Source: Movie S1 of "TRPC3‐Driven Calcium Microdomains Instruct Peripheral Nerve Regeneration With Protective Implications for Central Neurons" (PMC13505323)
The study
The authors image calcium close to the plasma membrane in cultured sensory neurons from dorsal root ganglia (DRG), and test what the ion channel TRPC3 does in calcium signalling, axon regrowth and nerve repair.

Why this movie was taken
It is part of the basic description of calcium signals in these neurons. It is a raw TIRF recording, a single greyscale panel, of one DRG neuron about 20 h after plating; no drug or stimulus is mentioned. By the methods, such neurons come from postnatal day 5 rats and carry Lck-GCaMP5g, a membrane-anchored calcium indicator (brighter when calcium rises); the caption itself does not repeat species or indicator. TIRF excites only a thin layer next to the coverslip, so brightness also depends on how close the membrane lies to the glass. The methods give about 50 ms exposure, 60 s recordings and room temperature (about 25°C). No clock or scale bar is visible in the frames supplied; playback speed is not stated, and many frames are repeats.

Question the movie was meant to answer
Does the calcium signal near the membrane change over time in this neuron, and if so, where and how?

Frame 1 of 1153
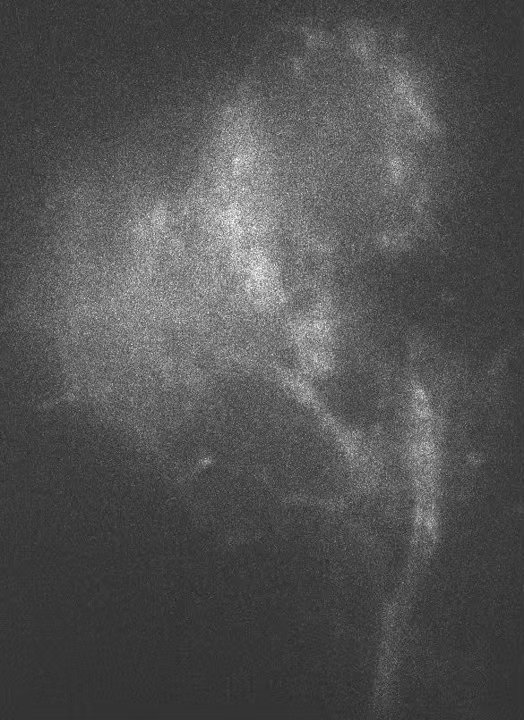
This is a sensory neuron about 20 h after being cut from its axon and plated, so it is probably rebuilding processes. Such neurons hold calcium near 100 nM inside against millimolar levels outside; channels in the plasma membrane and release from the endoplasmic reticulum raise it, while pumps, exchangers and buffers bring it back down. Entry through a channel such as TRPC3 would therefore be felt first just beneath the membrane, where Lck-GCaMP5g, if used here as in the methods, is anchored. With no stimulus mentioned, the recording asks whether the resting neuron generates calcium signals of its own, and whether they arise locally or across the whole cell.

At the start the neuron gives a dim, uneven signal. The cell body forms a broad haze crossed by a brighter patchy band, a neighbouring lobe is outlined by small patches at its margin, and a slender process leaves the body near a thicker neurite that runs away from it. Those patches may be membrane pressed closer to the glass, denser indicator or locally higher calcium; one frame cannot separate these. Brightening at a fixed contact site would favour calcium, whereas a shifting outline would suggest membrane movement.

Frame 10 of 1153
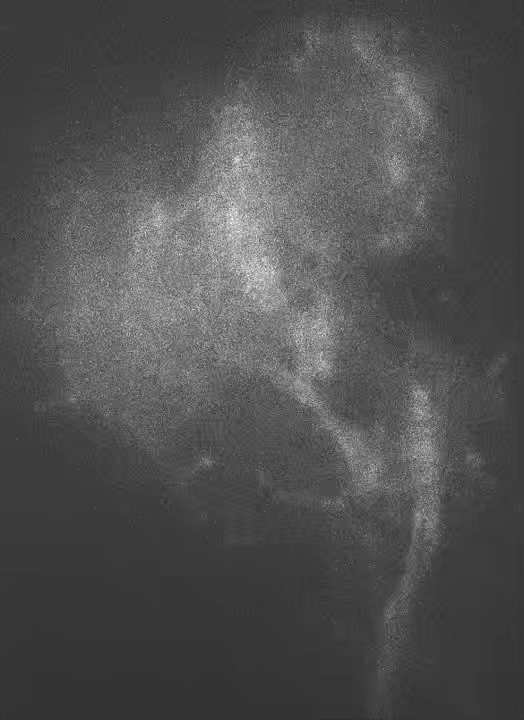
The neuron may be producing two small local calcium rises, one at the far end of its slender process and one further out along the thick neurite, while the cell body stays near rest. The widened end of the slender process, beside the thick neurite, brightens modestly over successive frames and stands out more clearly by the end; a short segment of the thick neurite, well away from the cell body, brightens over the same frames. Both processes keep their course, so calcium is a reasonable reading, although membrane settling closer to the glass could do the same; a later decline at the same places would favour calcium.

The cell body's band and the marginal patches of the neighbouring lobe hold their places without a clear rise, so those patches probably reflect stable contact or indicator density. Signals confined to two short stretches would fit a few channels opening or local store release, with pumps and buffers limiting the spread. They give no sign of a cell-wide calcium rise, and nothing here identifies TRPC3 as the source.

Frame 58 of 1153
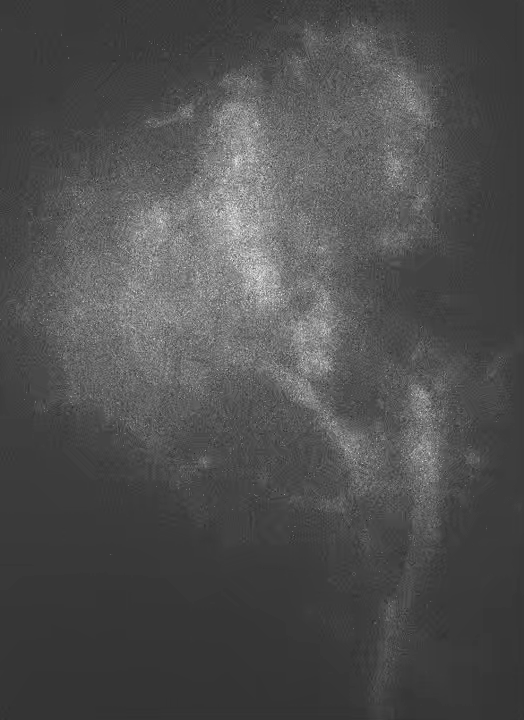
The neuron is generating brief, local calcium rises at separate membrane sites rather than one cell-wide response. The slender process loses its earlier brightening at the widened end, then flares just short of that end, peaking near frame 31 and fading by about frame 42, without changing course. That rise and fall at a fixed place strengthens the calcium reading of the earlier note, although a brief membrane movement toward the glass is not fully excluded.

The thick neurite takes part too. Its outer segment peaks near frame 15 and then dims, while a stretch nearer the body, at the neurite's bend, is bright through about frame 33 and falls sharply by frame 45. A pair of small spots on the cell body, beside its central band, peaks near frame 37 and is gone by frame 50, and by the current frame a short, fine process beside the upper cell body has lit up.

Such confinement suggests small clusters of channels, or store release just below the membrane, opening briefly before buffers, pumps and diffusion disperse the calcium. The sites peak at different frames, which argues against an action potential, but the channel remains unidentified.

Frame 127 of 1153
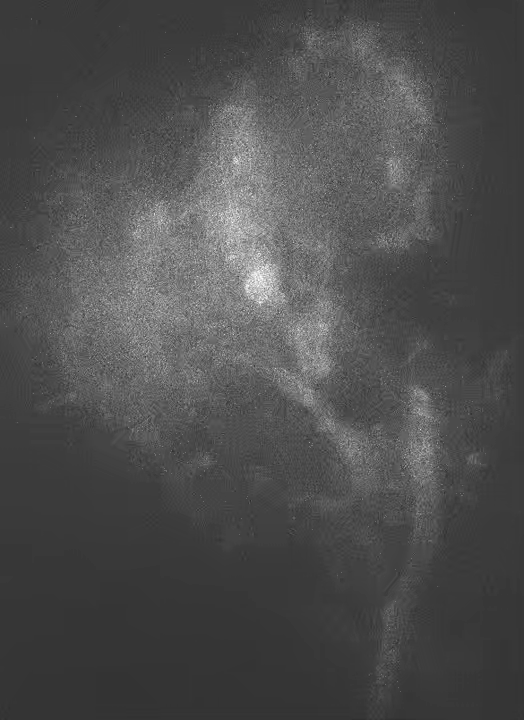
The neuron now produces its strongest cell-body calcium rise so far, at the lower end of the central band. This patch is near its usual level at frame 104, forms a compact bright spot within a few frames around 111 to 115, dips slightly near frame 125 and is rising again at frame 127, while the middle of the band and the neighbouring lobe do not brighten with it. Fast onset at a site that keeps its place favours calcium over membrane settling, and shows that a stable contact patch can also be an active site.

The short process beside the upper body and the nearby upper tip of the band stay lit until about frames 100 to 105, then fade within roughly 15 frames as the lower spot appears. The slender process brightens briefly near frame 105 where it leaves the body; no signal visibly travels from any of these places to the spot. Fine branches across the small gap beside the lower patch light near frame 69 and change shape, so movement is likely there.

A spot that persists with a dip suggests calcium supplied in more than one burst, probably by clustered channels or nearby stores, although slow indicator unbinding could join separate bursts. The recording does not separate these sources.

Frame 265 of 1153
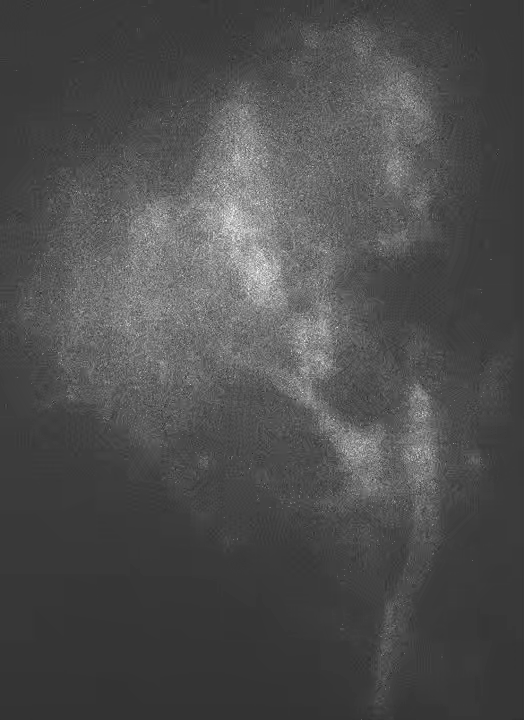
The neuron releases calcium at the lower end of its central band in a series of bursts, then lets the site go quiet. After a second peak near frame 131 the spot falls by about frame 140, returns weakly near 155, and fires again around frames 173 to 183 before merging back into its usual patch. Supply therefore stops and restarts several times, with pumps, buffers and diffusion winning in between; the patch that remains is better explained by close contact or dense indicator.

Between the bursts, a fine process at the cell body's lower outer margin flares near frame 141 and is faint again by about frame 175, and small spots appear higher in the band around frames 163 to 185. The upper thick neurite also brightens modestly near frame 163. In the gap beside the lower patch a fine process appears abruptly near frame 150 and changes shape, which movement explains as well as calcium does.

At frame 265 the widened end of the slender process brightens, with its course unchanged. This is the region that brightened near the start, so it may be a recurrently active site, perhaps where channels or nearby stores are concentrated. The activity still looks local, with sites peaking at different frames.

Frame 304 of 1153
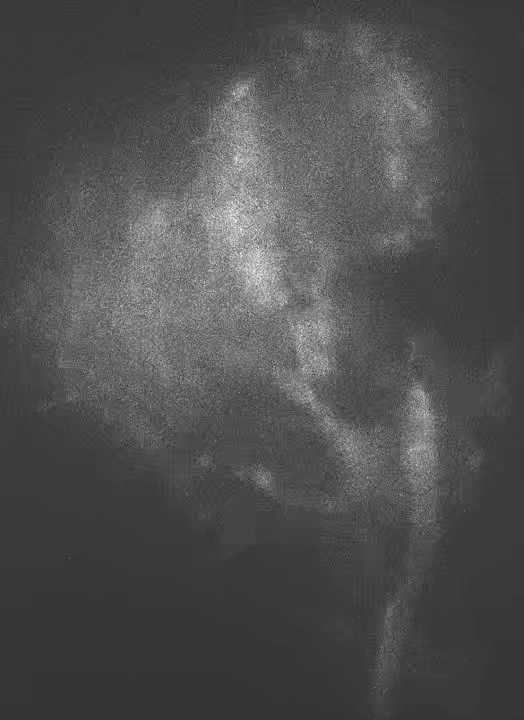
The neuron ends the calcium rise at the widened end of its slender process while two other sites become active. That end climbs in steps to a peak near frame 289, drops sharply by frame 297 and is back near its earlier level by frame 304, although the process keeps its course and the neighbouring thick neurite does not fade with it. This second rise and fall supports the idea of a recurrently active site. The stepwise climb suggests that calcium supply grew, perhaps as more channels opened, then stopped and let clearance win.

A small spot in the middle of the central band brightens near frame 287 and fades. The fine side branch curving below the cell body lights faintly near frame 273 and fades by frame 285. A compact spot then appears on it at frame 297 and strengthens by frame 304, as the upper tip of the central band brightens strongly. No front visibly travels between these distant sites, so separate local sources remain more likely than a spreading wave. For the thin branch, movement into the illuminated layer is still possible.

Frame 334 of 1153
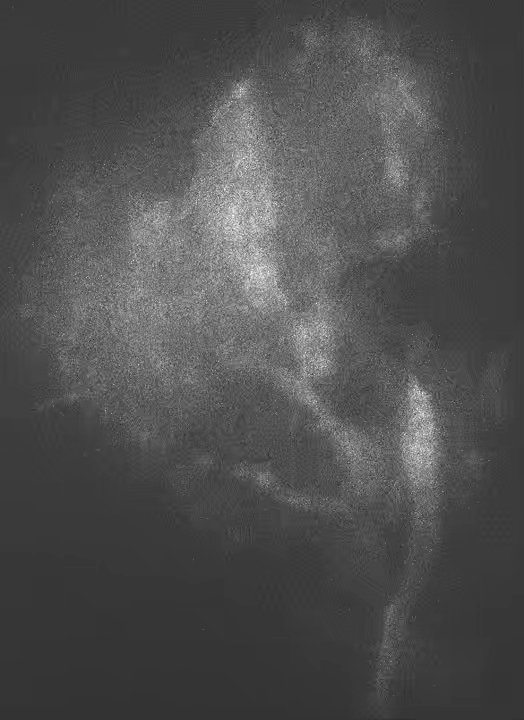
The neuron now raises calcium along the upper part of its thick neurite, the broadest rise so far. That stretch begins to brighten near frame 315, climbs steeply after about frame 325 and is still rising at frame 334, on an unchanged outline. Calcium entering or being released along a length of neurite would do this; a whole segment settling toward the glass could look similar, and a later fall would help decide.

The neuron also returns to sites it has used recently. The widened end of the slender process brightens briefly around frame 319 and is back near its earlier level by frame 324, a much shorter event than the one that ended near frame 297. The spot on the fine side branch almost vanishes at frame 324, then returns, and by frame 334 more of the branch is lit. The tip of the central band holds a compact spot until about frame 331 and is softer at frame 334, just as the side of the band facing the lobe begins to brighten.

Recurrence at fixed places suggests standing clusters of channels or nearby stores that reopen after calcium is cleared. The neighbouring lobe shows no matching rise, so there is still no cell-wide event.

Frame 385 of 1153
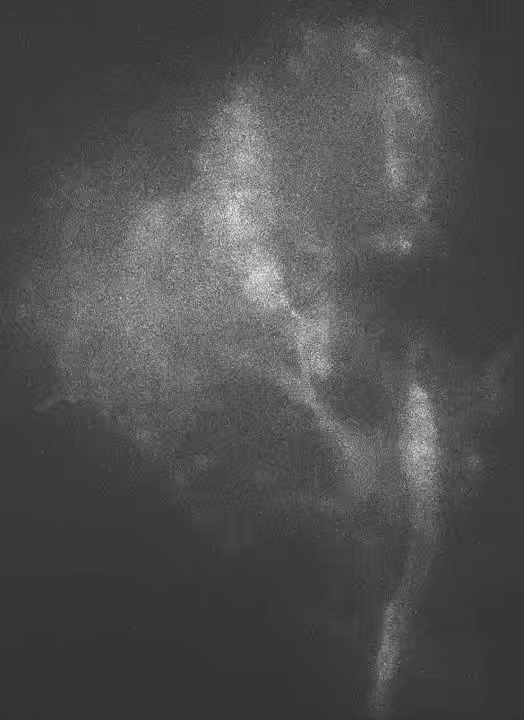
The neuron ends the calcium rise in its upper thick neurite and, after a broad brightening of the upper central band, reactivates the band's lower end. The neurite stays high from about frame 340 to 372, then loses roughly half of the rise by frame 385, which supports calcium over a lasting change of contact; its far part begins to brighten as this happens. The upper half of the band lights as one sharp-edged area around frames 335 to 361, wider than any spot so far; this could be calcium beneath a whole contact patch, or that patch pressing closer to the glass.

The lower patch is soft at frame 359, compact by frame 370, brightest near frame 377 and weakening by frame 385. Its return at the same place makes a standing cluster of channels or nearby stores more likely. A narrow strand running from it toward the base of the slender process appears just as it peaks and stays bright as it weakens. Calcium may be passing along this thin path, or a membrane fold may be settling closer to the glass.

The fine side branch fades in steps and is almost lost by frame 385, when a small spot at the neighbouring lobe's lower margin becomes that lobe's clearest activity yet. Signalling remains regional at most.

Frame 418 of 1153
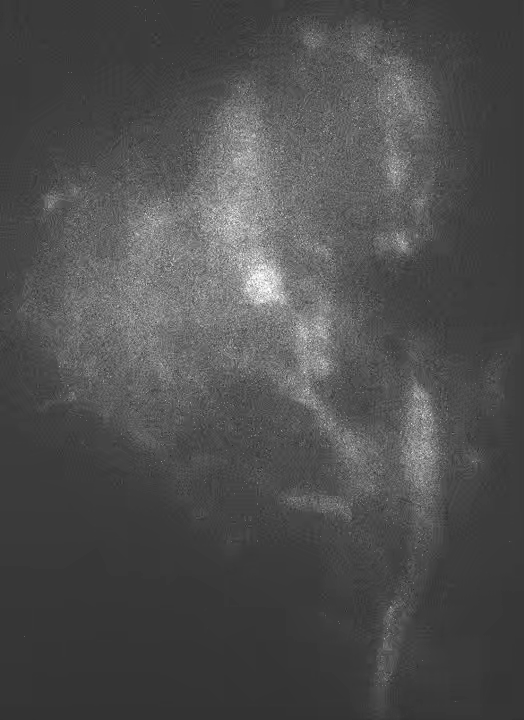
The neuron sends a strong, brief calcium rise through the far part of its thick neurite and then refires the lower end of its central band. The far neurite brightens from about frame 380, peaks near frame 397 and is nearly back by frame 411 on an unchanged course, while the upper neurite goes on dimming from its earlier rise. Two stretches of one neurite rising in turn could mean activity moving outward, or separate local sources; the stretch between them shows no clear front.

The lower patch stays soft through frame 407, rises between about frames 411 and 417 and is a bright spot at frame 418, about as abruptly as around frame 111. A sharp rise at the same place, with the rest of the band unchanged, strongly favours calcium from a standing cluster of channels or nearby stores that recovers between openings. The narrow strand toward the slender process fades as this spot rises, which weakens my earlier suggestion that calcium spreads along it.

Small spots at the cell body's outer upper margin appear at almost the same time as the lower spot, though far from it. A short segment along the fine side branch lights by frame 407 and persists, too early to have been triggered by the visible flare. Signalling is still local.

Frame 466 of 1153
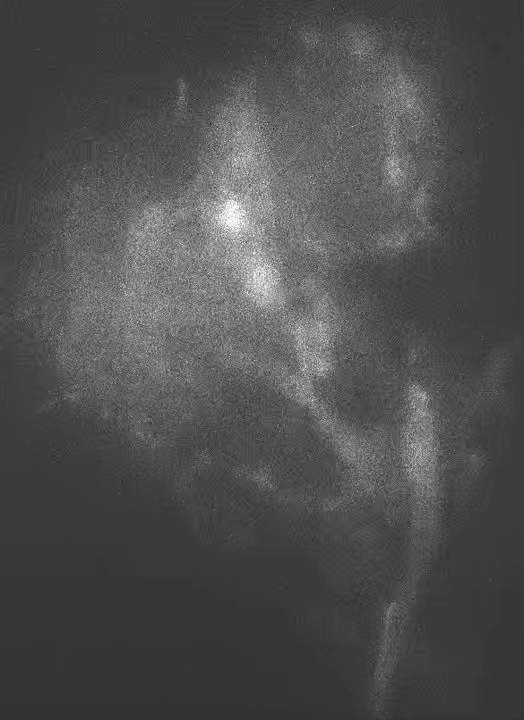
The neuron opens a new calcium source partway up its central band as the lower source winds down. The new spot is absent at frame 458 and by frame 466 is the brightest point in the cell, with the band around it unchanged. So sharp a rise within a stable contact area favours calcium, probably from clustered channels or stores just beneath the membrane. The lower spot peaks near frame 429, loses almost half of its rise by about frame 440, holds that level, and drops again near frame 465 just as the new spot ignites. The coincidence hints at a link, but no signal bridges the two and one instance cannot establish it.

The spots at the cell body's outer margin fade by frame 458. The neighbouring lobe's lower-margin spot peaks near frame 437 and fades by the end, supporting that lobe's involvement. A short process beside the upper body, pointing differently from the one lit earlier, lights by frame 434 and persists, so these fine processes may be moving as well as signalling. Along the fine side branch, the lit segment fades by about frame 445 before a portion nearer the body brightens at frame 466, although movement of so thin a branch could contribute.

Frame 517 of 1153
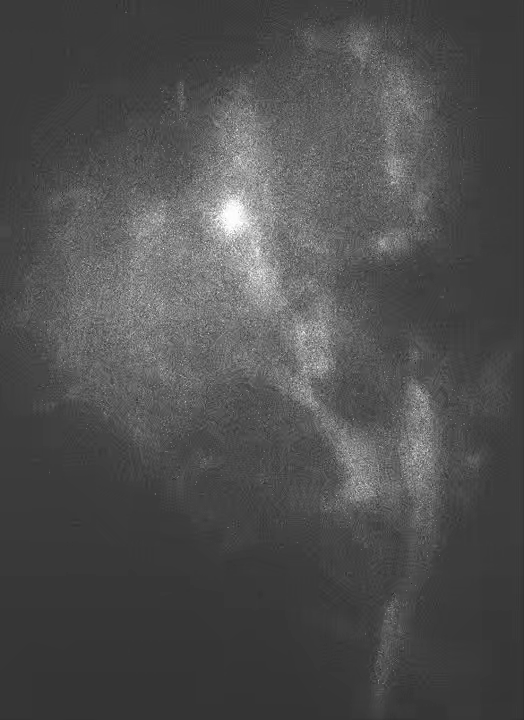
The neuron sustains the new mid-band calcium source while clearing the lower one. The mid-band spot stays fixed and bright throughout and is somewhat broader by frames 500 to 517, whereas the lower patch remains distinct until about frame 488, then softens into the band. Prolonged brightness suggests that entry or store release keeps pace with pumping and buffering. By frame 517 a short streak begins to show beside the mid-band spot on the side facing the lower site, so calcium may be spreading a short way, or a separate small source may be opening.

The slender process brightens briefly near frame 473 and dims by frame 483. It then lights just short of its widened end near frame 505, and by frame 517 the signal is strongest further out, in the fan where that end spreads toward the thick neurite, while the shaft has dimmed. That order fits calcium moving outward or neighbouring sources opening in turn. The nearby fine side branch does not follow.

The neighbouring lobe flares briefly at the top of its margin around frame 512 and forms a compact spot at its lower margin by frame 517. Faint patches return at the cell body's outer upper margin from frame 500; membrane contact could contribute to these.

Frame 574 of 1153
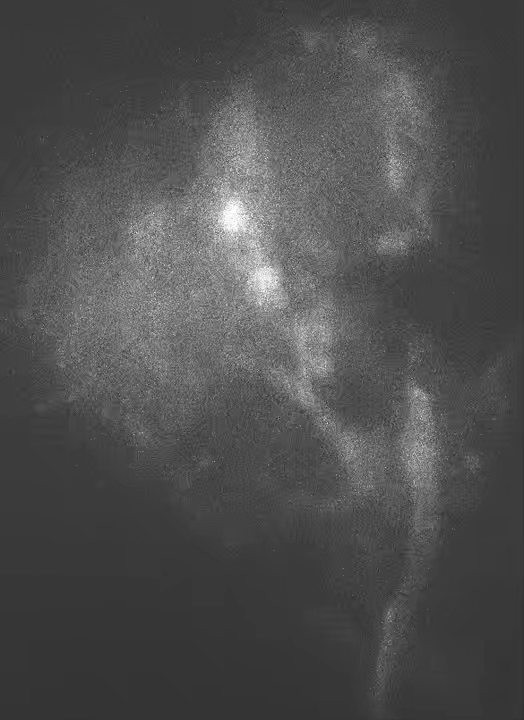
The neuron reactivates the lower end of its central band while the mid-band source is still running, after a short streak between the two has lit. The streak brightens near frame 525, dims by about frame 540 and lights again from about frame 547 to beyond 565; the lower patch stays soft through frame 549, begins to rise just after the streak's second flare, and is a distinct spot by frame 565 that is brighter still at frame 574. This order, source, streak, then neighbour, fits calcium sensitising the next site along the band, but the streak's first flare raised nothing at the lower site, so independent openings remain possible. The lower rise builds more gradually than the abrupt onset near frame 413, perhaps because channels are recruited in steps. The mid-band spot stays fixed and bright, so its calcium supply probably continues.

The outer fan of the slender process stays bright to about frame 523 and loses its rise by about frame 535, again favouring calcium being cleared, and its edge next to the thick neurite flares briefly near frame 558. The neighbouring lobe's lower-margin spot rises to a peak near frame 540 and then declines. The short process beside the upper body fades over the later part of the interval.

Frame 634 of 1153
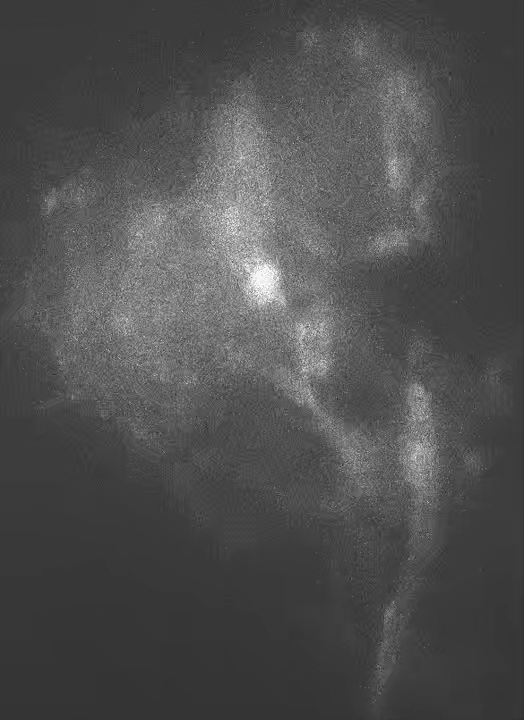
The neuron shuts down its mid-band calcium source as the lower one takes over. The mid-band spot, active since about frame 463, falls mainly between frames 585 and 600 and is nearly lost in its contact patch by frame 604. The lower spot strengthens to a peak near frame 603, eases slightly, and stays bright at frame 634. The streak between them, still lit at frame 574, fades by about frame 587, before the mid-band spot does. Opposite changes at such close sites argue against a focus shift or the whole membrane moving, and the mid-band fall at a fixed place supports clearance after supply stopped. Channels may have inactivated, perhaps through calcium feedback, or a local store may have run down. Because the two overlapped and the streak was already fading, the handover need not be causal.

The outer segment of the fine side branch flares for only a few frames near frame 599. Small spots reappear at the cell body's outer upper margin, faintly at frame 624 and clearly at 634, making this a recurrent site too, though contact may contribute. The neighbouring lobe's lower margin brightens again toward frame 634, and a compact spot in the thick neurite hints at local activity there. No cell-wide rise accompanies these events.

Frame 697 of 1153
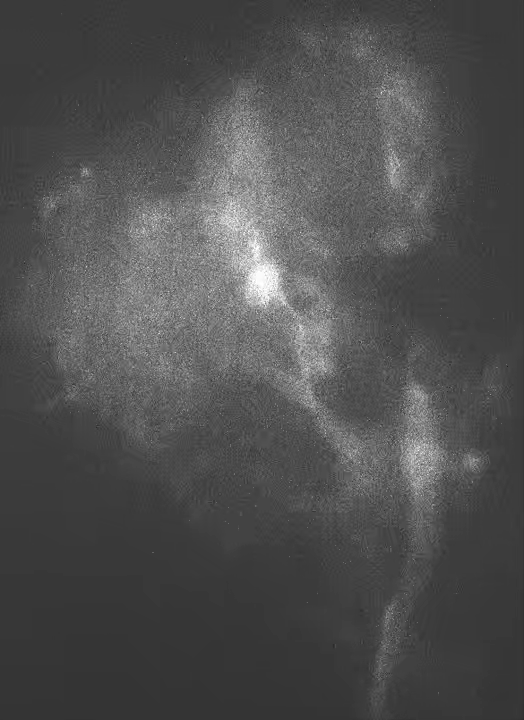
The neuron keeps the lower source of its central band running and, late in the interval, strengthens it as activity extends along a thin line on either side. The spot holds its place, sags a little near frame 680 and then climbs again through frame 697. The streak toward the mid-band site, which flickers near frame 659, returns from about frame 680 and grows over the same frames; the narrow strand toward the slender process sharpens from about frame 693. Calcium from the stronger source may now be spreading both ways along a thin fold or process, which partly revives the idea I weakened at frame 418. Yet the streak rises slightly ahead of the spot, so separate channels opening along the line, or closer contact, fit as well.

The spots at the cell body's outer upper margin stay lit for most of the interval, a sustained event at a recurrent site, and a tiny one nearby flares near frame 697, when a small spot beside the thick neurite also begins to brighten. The neighbouring lobe's lower margin peaks near frame 641 and dims, consistent with clearance there. These changes remain confined to separate sites, without a cell-wide rise.

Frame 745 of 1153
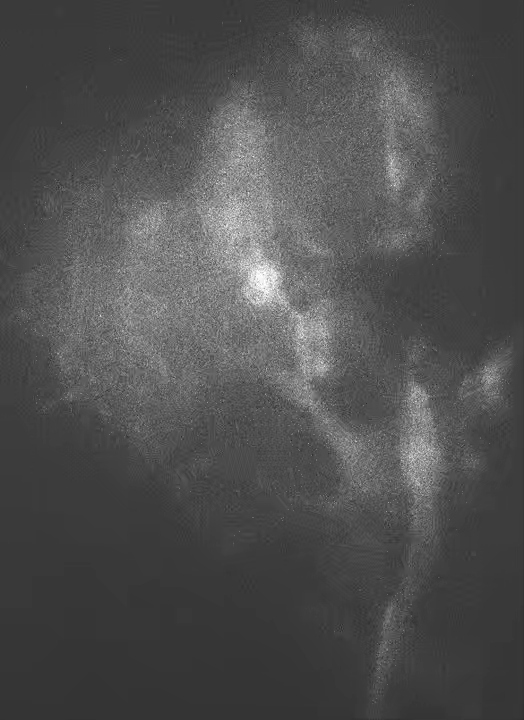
The neuron keeps the lower source of its central band supplied while several smaller calcium rises around it start and end. The small spot beside the thick neurite peaks near frame 703 and is mostly gone by 713, a fast fall at a fixed place that fits a brief channel opening or store release; the adjoining stretch of the thick neurite brightens with it and decays much more slowly. The slender process flares just short of its widened end, peaking near frame 731 and fading by 745 on an unchanged course, again marking a recurrent site.

The streak toward the mid-band site lasts until about frame 733 and is lost by 745, and a modest rise at the mid-band site itself falls with it. The strand on the other side of the lower source dims near frame 721, then brightens again from about 729, while the source only eases. The two sides of the line therefore change independently, which fits separate local sources, or changes in contact, better than calcium spreading both ways from one spot.

Beyond the thick neurite, a faint process brightens sharply by frame 737 and shows more of its extent by 745. Calcium may be rising there, but its changing outline leaves movement toward the glass open, and it may belong to another cell.

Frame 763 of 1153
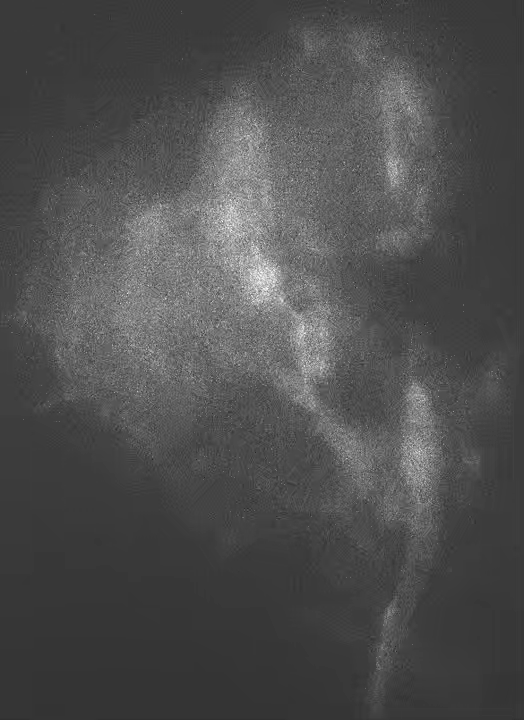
The neuron abruptly begins to clear calcium from the lower source of its central band, after a run that began near frame 560. The spot holds through about frame 753, then loses roughly two thirds of its extra signal by frame 763, about half a second at the stated exposure, and is clearly softer though still brighter than its surroundings. So quick a fall suggests that most of the supply stopped together, perhaps because the channels in the cluster closed or a nearby store emptied; with indicator unbinding adding delay, calcium itself may have fallen faster still. The adjoining strand dims until about frame 757 but recovers by 763 as the source goes on falling, so its brightness owes more to membrane contact or its own calcium than to spread from the spot.

The faint process beyond the thick neurite loses its flare by about frame 760. Its rise and fall supports a brief calcium event, but retreat from the glass could look the same. One segment of the thick neurite also fades over these frames while its upper part holds steady, which argues against a general focus change. The outer fan of the slender process begins to brighten next to the neurite by frame 763.

